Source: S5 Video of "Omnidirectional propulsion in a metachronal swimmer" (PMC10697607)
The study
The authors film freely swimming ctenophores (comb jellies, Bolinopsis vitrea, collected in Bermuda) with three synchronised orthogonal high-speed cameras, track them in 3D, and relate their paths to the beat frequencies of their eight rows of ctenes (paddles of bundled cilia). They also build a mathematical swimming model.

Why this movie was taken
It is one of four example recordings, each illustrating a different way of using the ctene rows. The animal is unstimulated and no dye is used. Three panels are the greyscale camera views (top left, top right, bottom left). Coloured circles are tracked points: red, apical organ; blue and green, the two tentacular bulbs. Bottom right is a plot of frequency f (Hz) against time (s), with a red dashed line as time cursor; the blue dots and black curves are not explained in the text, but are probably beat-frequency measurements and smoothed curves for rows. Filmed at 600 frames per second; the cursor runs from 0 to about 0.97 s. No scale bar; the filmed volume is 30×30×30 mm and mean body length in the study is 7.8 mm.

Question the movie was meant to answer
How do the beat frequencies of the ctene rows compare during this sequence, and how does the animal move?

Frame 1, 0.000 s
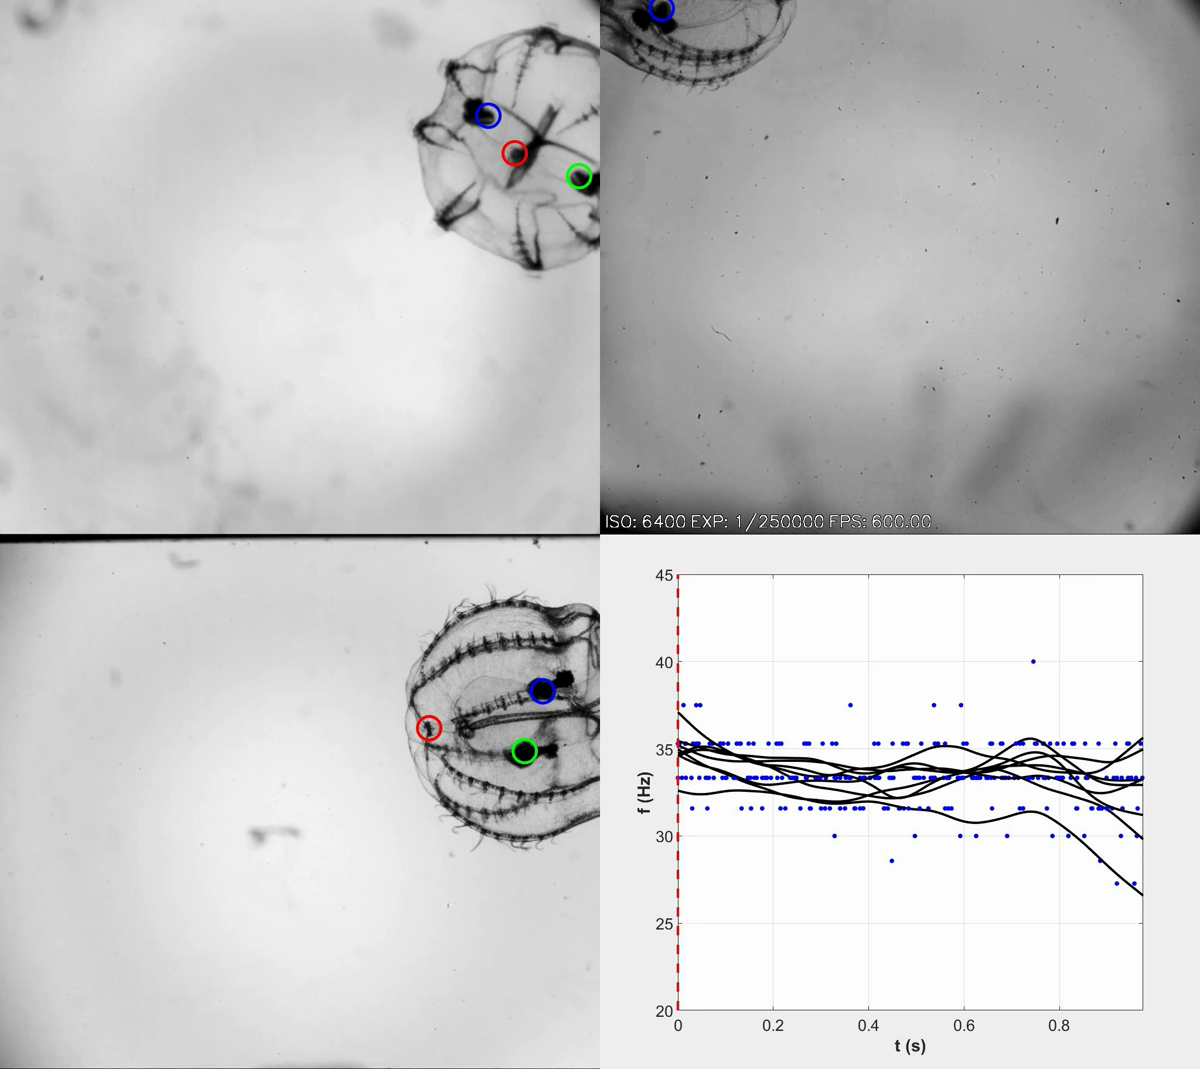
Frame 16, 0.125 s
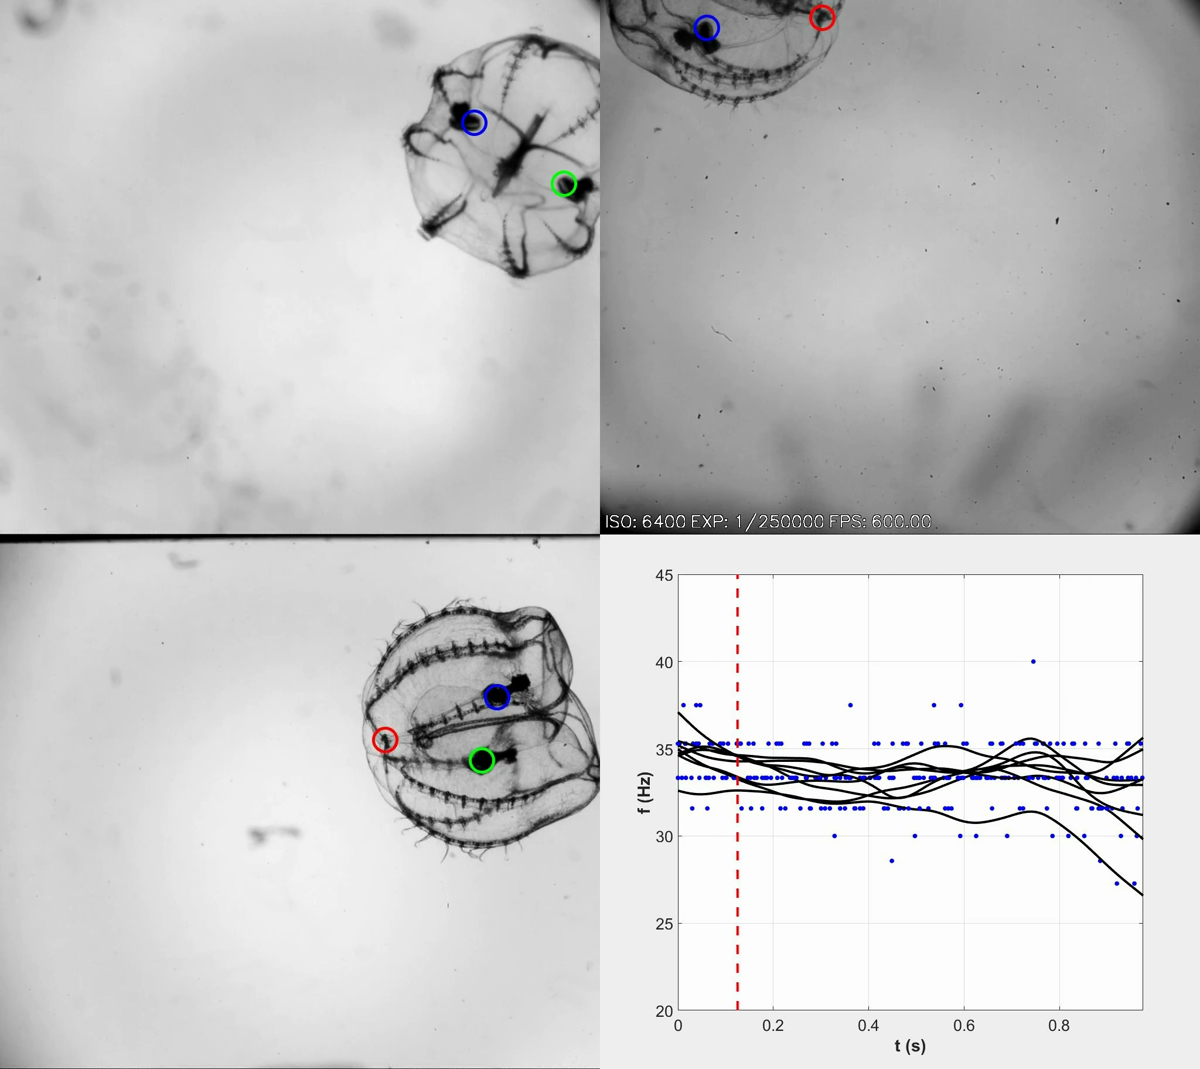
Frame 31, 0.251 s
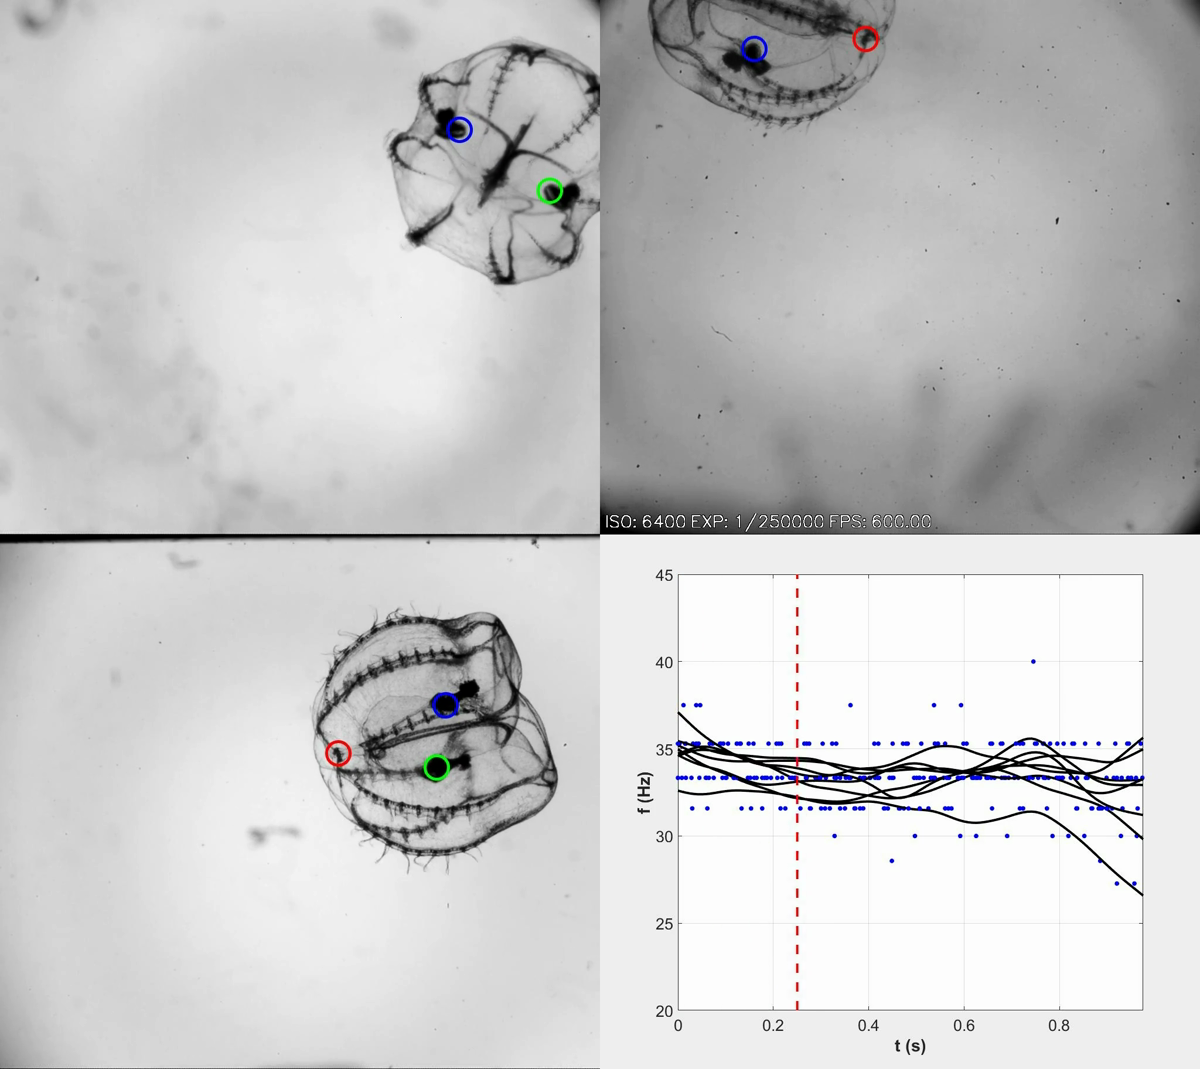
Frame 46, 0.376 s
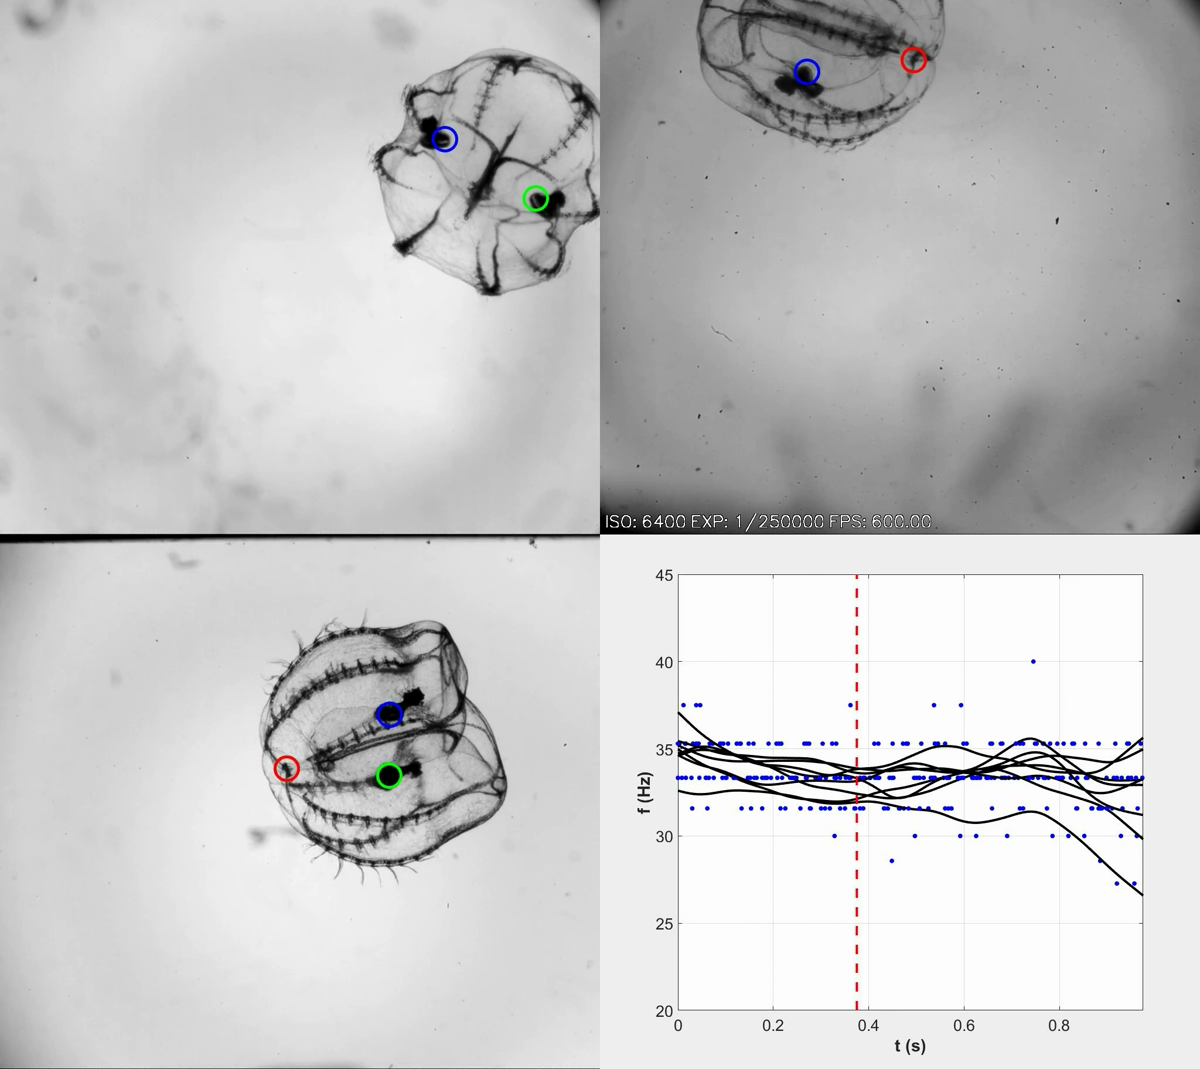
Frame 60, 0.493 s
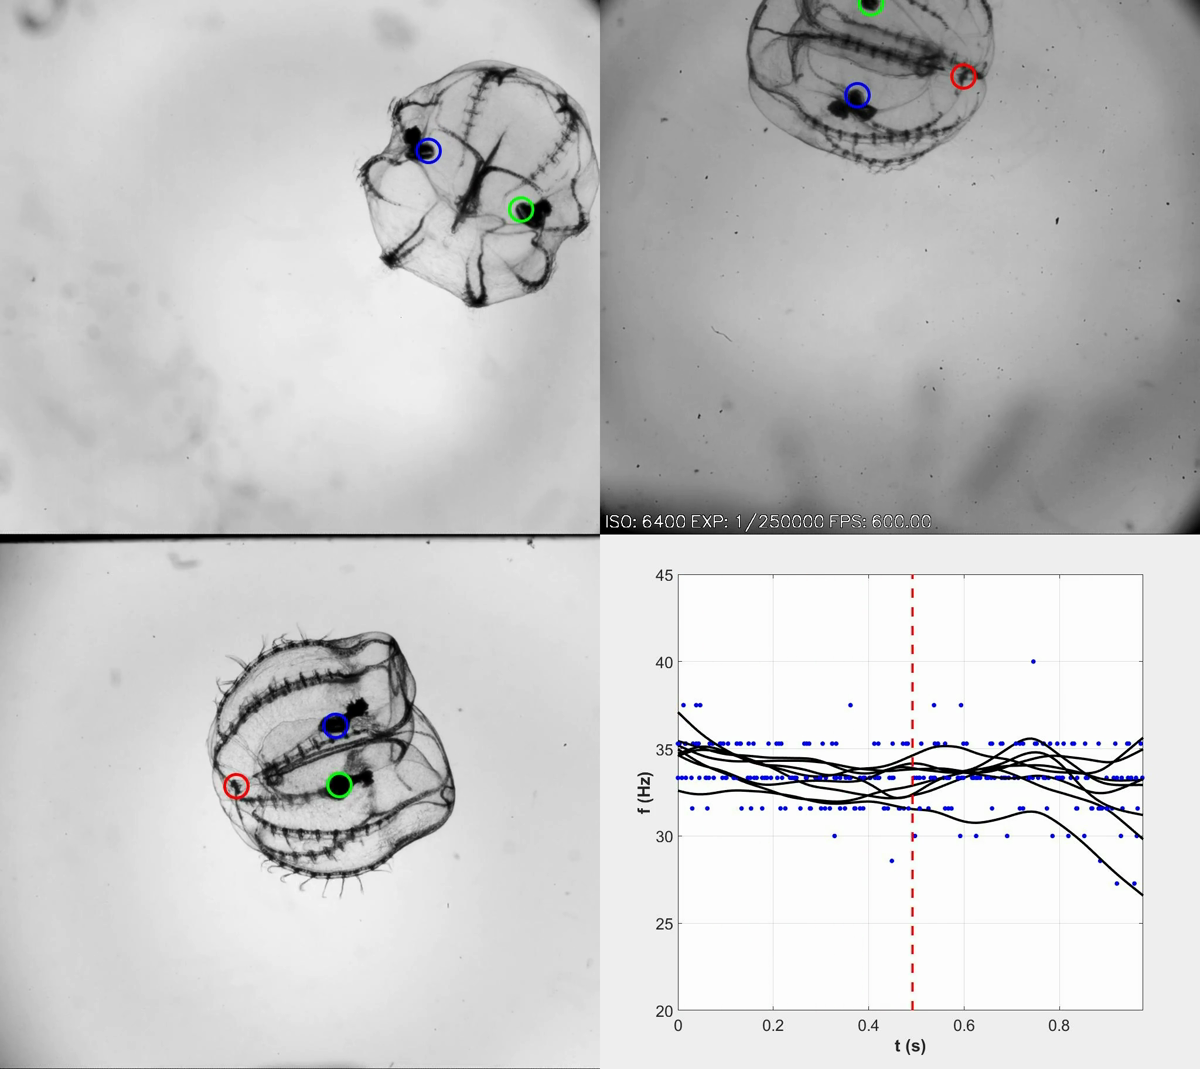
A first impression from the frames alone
Speed rises by about 40% while fitted row frequencies stay flat or fall. Seen: in side view the midpoint of the two tentacular bulbs covers more distance per unit time in each successive quarter, from about 19 to 26-27 mm/s if the panel spans 30 mm. The apical organ shows the same trend. The distance from apical organ to bulb midpoint stays nearly constant in this view, so a change in magnification is unlikely. Over the same time most fitted curves stay near 33-35 Hz and the lowest falls to about 27 Hz. Inference: either thrust per beat grows (amplitude, metachronal lag or reversed-stroke quality) or the animal is still accelerating after a start or reversal before the record. For a near-neutrally buoyant body of this size at a Reynolds number of a few hundred, ordinary drag gives a relaxation time of order one second. The second explanation is therefore plausible, and the earlier note that the body would quickly lose speed if it coasted is doubtful.

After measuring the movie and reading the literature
Comb jelly still speeding up at steady beat
In one one-second clip, a comb jelly swimming apical-organ-first speeds up by about 40% although its comb rows keep beating about 33 times a second or slow slightly, and ordinary inertia (a heavy body that has not yet reached its final speed) is enough to explain it, though a modest change in the strokes is not ruled out.

First, what could not be tested: ctene amplitude, stroke shape and phase lag were not tracked one by one, the 3D calibration is not available, and no footage precedes the record. This is one animal in one movie, the only mode-4 example supplied.

The animal swims with its apical organ in front, the direction the paper calls backward. Its speed really does rise. The midpoint of the tentacular bulbs moves at 18.6, 21.6, 24.6 and 26.9 mm/s in successive quarters of the side view, and a factor of 1.40 remains with depth added. The apical organ and a second camera show the same trend. Body size in the image is constant, the time cursor uniform and the water barely moves. Beat frequency, re-measured at the two silhouette edges, is flat at about 33 Hz above and falls from 33 to 31 Hz below, in line with the plotted curves.

The first reader offered two readings. The second, that the animal is still gathering speed, is enough. For a body nearly 12 mm across moving at about 2 cm/s, its own mass plus the water it carries delays the approach to final speed by something like a second. Constant thrust against sphere drag reproduces the path to 0.027 mm over 23 mm, as well as a free cubic, with a terminal speed near 33 mm/s. If thrust may drift, it moves by +4% or -9%. Against this, drag was not measured: at 1.5-2 times the sphere value constant thrust fits less well and a thrust rise of 10-31% is preferred. A modest change in stroke is therefore not excluded. Speed following thrust instantly would need 1.74 times the thrust in this model, which is unlikely.

One cue points towards the cilia. Flicker above the upper row strengthens by 40% and widens by 2 px without loss of focus, but the lower row hardly changes: one of two rows. The body axis swings by over 20 degrees, so a row may simply be turning into silhouette.

S6 behaves similarly where readable, but two windows gave no usable beat peak and its frame rate is unknown. S2-S4 also speed up, with changing frequencies, so they cannot test it.

The paper's model already contains body and added mass, and it says animals enter with differing speeds. I found no speed trace of this sequence in the parts viewed; Fig 7 could not be seen. The practical point is that an average over a one-second record need not be the steady speed for that beat frequency. This is ordinary mechanics, so interest is low.

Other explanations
1) Thrust per beat grows and adds to inertia, about 20%. For: the higher-drag fits above; the upper-edge row's tip-band flicker rises 13.9 to 19.5 grey levels and its reach 12.7 to 14.8 px, with row-base sharpness unchanged (40.1, 39.5, 39.7). Against: the lower-edge row barely changes (14.6 to 15.1; 14.1 to 14.6 px) and slows, so 1 of 2 rows measured supports it; the axis swings from -4 to -27 degrees and a row may just turn into silhouette. 2) Quasi-steady swimming with speed following thrust, under 3%: needs drag and thrust up x1.74 at flat frequency. 3) Artefact of magnification, depth, timing or water flow, under 2%: two cameras agree, apparent size constant, cursor uniform, specks nearly still. 4) Rotation inflating bulb speed, under 2%: apical organ, bulbs and axis midpoint all rise x1.39-1.45.

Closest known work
Nearest opened: PMC10697607 (source): same animal and movie, same equation of motion with added mass; differs in giving only averaged speeds and no account of acceleration in S5. What is left as new is just the speed trace of this one record. PMC7576154 (opened for passages): thrust by bending ctenes in ctenophores including Bolinopsis; passages returned do not treat body acceleration at constant frequency. PMC6458386 (search opening only): Ocyropsis gains speed by lobe rowing, a different mechanism. PMC10303694 (search opening only): mantis shrimp pleopod kinematics; a lead, not tested. Five searches showed no paper with this exact case; only open PMC titles and abstracts were searched. Gradual approach to terminal speed under constant force is established mechanics.

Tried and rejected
Magnification change, tracker choice, rotation, time-axis distortion and water flow were tested and rejected as causes. A degree-4 path fit suggested thrust rising then falling (28.6, 37.8, 28.2 uN) but a cubic gives a flat 34.8-36.4 uN; the two disagree mainly at the ends, so the shape is not relied on. The top-left and top-right cameras disagree on depth speed (about 118 against 178 px/s for the blue bulb in the last quarter), perhaps from camera tilt; both were used and the ratio changes by about 0.01. The first edge-tracing run failed and was rewritten. Blob tracking in S6 jumped between features early on, so template tracking was used for the 20-frame speeds; the later part of the blob track, which agrees, gave the windowed speeds in a check.

